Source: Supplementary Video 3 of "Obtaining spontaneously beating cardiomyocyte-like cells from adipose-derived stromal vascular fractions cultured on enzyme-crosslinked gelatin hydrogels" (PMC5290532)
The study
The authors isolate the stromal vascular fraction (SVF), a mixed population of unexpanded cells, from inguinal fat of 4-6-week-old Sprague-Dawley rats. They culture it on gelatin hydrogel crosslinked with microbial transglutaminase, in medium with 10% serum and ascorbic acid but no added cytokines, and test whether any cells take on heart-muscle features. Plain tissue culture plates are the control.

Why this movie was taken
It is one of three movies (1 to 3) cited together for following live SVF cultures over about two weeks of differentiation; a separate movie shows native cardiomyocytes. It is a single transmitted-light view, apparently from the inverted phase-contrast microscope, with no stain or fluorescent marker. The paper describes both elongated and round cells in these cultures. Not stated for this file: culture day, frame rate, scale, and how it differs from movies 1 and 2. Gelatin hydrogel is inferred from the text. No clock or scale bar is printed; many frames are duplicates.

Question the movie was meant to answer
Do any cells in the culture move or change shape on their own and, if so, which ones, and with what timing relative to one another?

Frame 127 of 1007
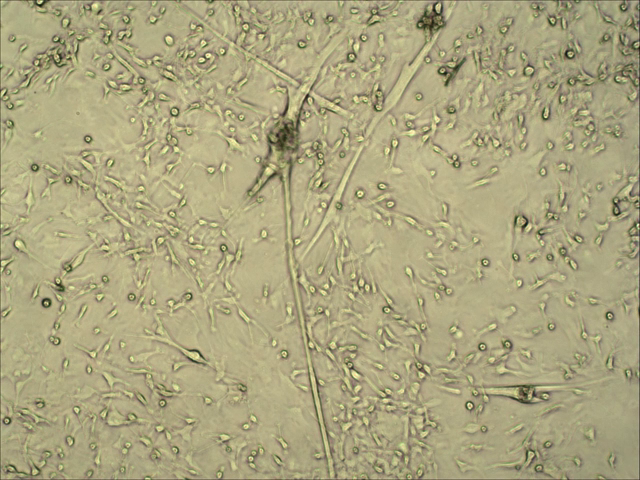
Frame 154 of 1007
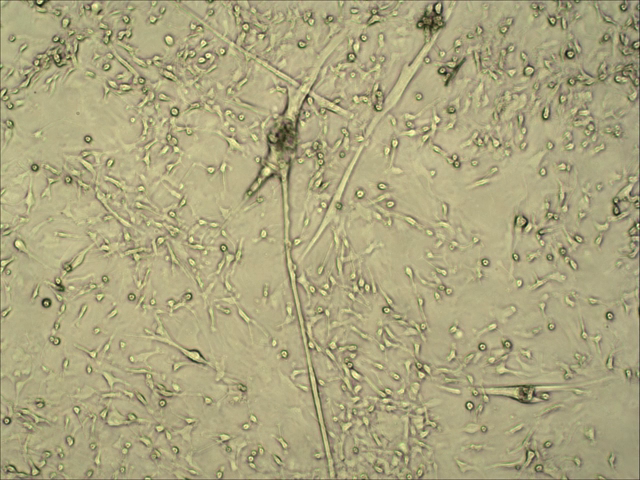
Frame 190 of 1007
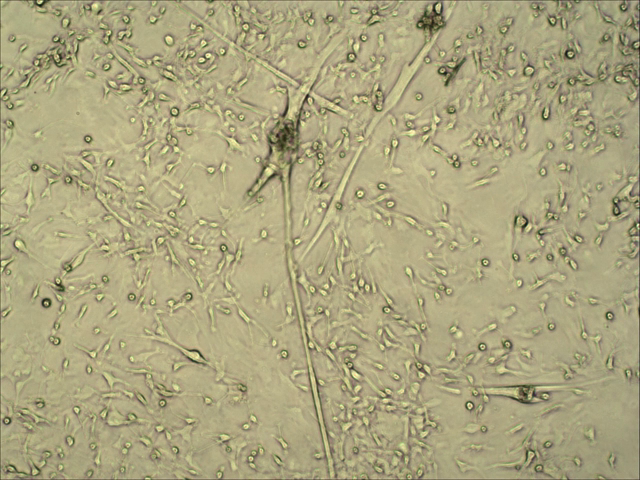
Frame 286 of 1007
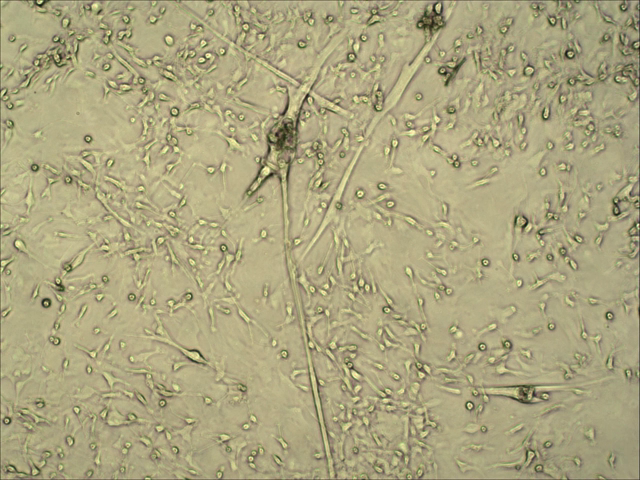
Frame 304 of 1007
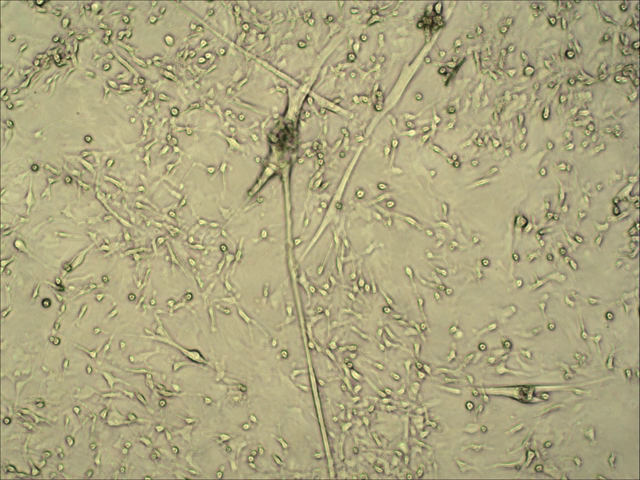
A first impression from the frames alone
Strap and arm pass through one closed cycle with a fixed lag instead of moving together. Seen: wherever an intermediate image was caught, the strap turns scalloped while the arm's base is only partly broadened, and smooths and pales while the arm is still broad. Tension alone, or a rigid tilt, would tend to retrace one path on the way in and out. Inference: either activation spreads along the structure, several cells fire in series, or a slack passive span follows a distant pull with a delay. The background mentions no internal lag. A true conduction delay would say something about coupling inside the structure. Sparse images leave the direction of the lag less certain than its existence.

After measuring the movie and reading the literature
Apparent beat delay comes from camera row scanning
The long strap seems to beat out of step with its arm, but the timing depends mainly on how far down the picture each part lies, as expected if a slow camera records row by row while everything beats nearly together.

The two deciding experiments, filming with a camera that exposes all rows together or turning the dish by 90 degrees, cannot be done from these files, and the camera is not described. What follows separates what is seen from that inferred cause.

The culture holds a beating clump with a short arm, a long strap and rods above it. The first reader saw images in which the strap had changed while the arm had only partly followed, and inferred a fixed internal delay. The mixed images are real: about 58 distinct pictures form a closed, rhythmic cycle.

The offset does not separate arm from strap. Timing changes smoothly down the strap by more than 0.4 of a beat. The arm is a separate branch, yet in 12 of 15 shared image rows it keeps time with the strap within 0.025 of a beat. A rule fitted only to the strap's rows predicts the arm, clump and rods within 0.02 on average. A wave leaving the clump should lag in both directions, but the rods above continue the strap's trend. Overall, row predicts timing better than distance from the clump (0.97 against 0.81), although above the clump alone the two are equal.

Movie 2 shows the same behaviour in broad, differently arranged tissue: timing forms almost horizontal stripes, in 51 row bands spanning about 324 pixels. Tissue is unlikely to conduct along the image's vertical axis in two separate fields; a slow camera reading rows in sequence would show this. Movie 1 is compatible but its geometry confounds the test. Movies 4 and 5 show no clear row effect, so the pattern is clear in two of five movies.

Several measurements do not fit perfectly. The row slope in movie 3 is uneven. Movie 2's stripes are tilted by 3.8 degrees (95% 2.5 to 5.1). The thin end of the arm departs by up to 0.05 of a beat. A small true lag may therefore coexist. True beat frequency and direction remain aliased.

I conclude, at about 90%, that row-by-row readout makes the parts look out of step. All seven figures and the text of the source paper report concurrent beating or markers, never internal timing. Related SVF studies report synchronous beating, and the camera effect is well known. One correction: a second clump at the top edge shares the main rhythm, consistent with the paper's concurrent beating; whether the clumps are coupled is untested.

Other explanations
True contraction or excitation wave as the main cause: about 5%. For: smooth gradient along the strap; small tilt in movie 2. Against: separate branches match by row (12 of 15), rods above the clump continue the same trend, similar image-axis gradient in movie 2.
Passive slack or viscoelastic delay: about 2%. For: bent strap with large sideways motion. Against: arm and rods obey the strap's row model; broad tissue in movie 2 shows the same pattern.
Mixed-time images from coding or tearing: about 3%, also an artefact. For: repeated images, ghosted edges. Against: smooth gradient rather than one cut.
Focus change or rigid tilt: under 1%. Against: still background does not follow the rhythm.
A small true lag added to row readout is not excluded and is treated as the novel case.

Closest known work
Nearest: PMC13289718 (opened). It describes the rolling-shutter effect: motion becomes a function of row index. Same mechanism; it differs in being a correction method, not beating SVF cells. Nothing biological is left as new; what remains is only a caution for reading these movies.
PMC7810870 (opened): mouse SVF beating tubes with synchronised contraction in clusters; no arm-strap lag in passages read.
PMC4206990 (opened): multinucleated SVF tubes beating partly in synchrony; no lag in passages read.
PMC10347156 (not opened, abstract): row-by-row exposure used to detect vibration.

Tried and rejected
Ring as proof of biological lag: rejected. A simulated simultaneous beat seen by a global shutter gave minimum/mean radius 0.73 against 0.89 with rolling readout, so the ring is not diagnostic. Wave radiating from the clump: worse overall (0.81 against 0.97), equal above the clump. Frequency and true direction: aliased; several peaks fit.
Movie 1: correlation falls from 0.963 at under 12 rows apart to 0.831 at 100-140 rows, but stays 0.954 along a row at 160-300 px. Compatible, yet row separation there also means moving between diagonal and horizontal parts. Its PC2 weight correlates -0.67 with row on the diagonal and 0.03 with x on the horizontal part; a first harmonic fit found no useful row slope.
Movie 4: row fit 0.777 against 0.767 without slope; refresh is about every 4 file frames, so a weak effect could be missed. Movie 5: correlations along the diagonal cell stay 0.56-0.58, no decay with row; different microscope and calcium signal.
A check failed on syntax and was rerun as a check.

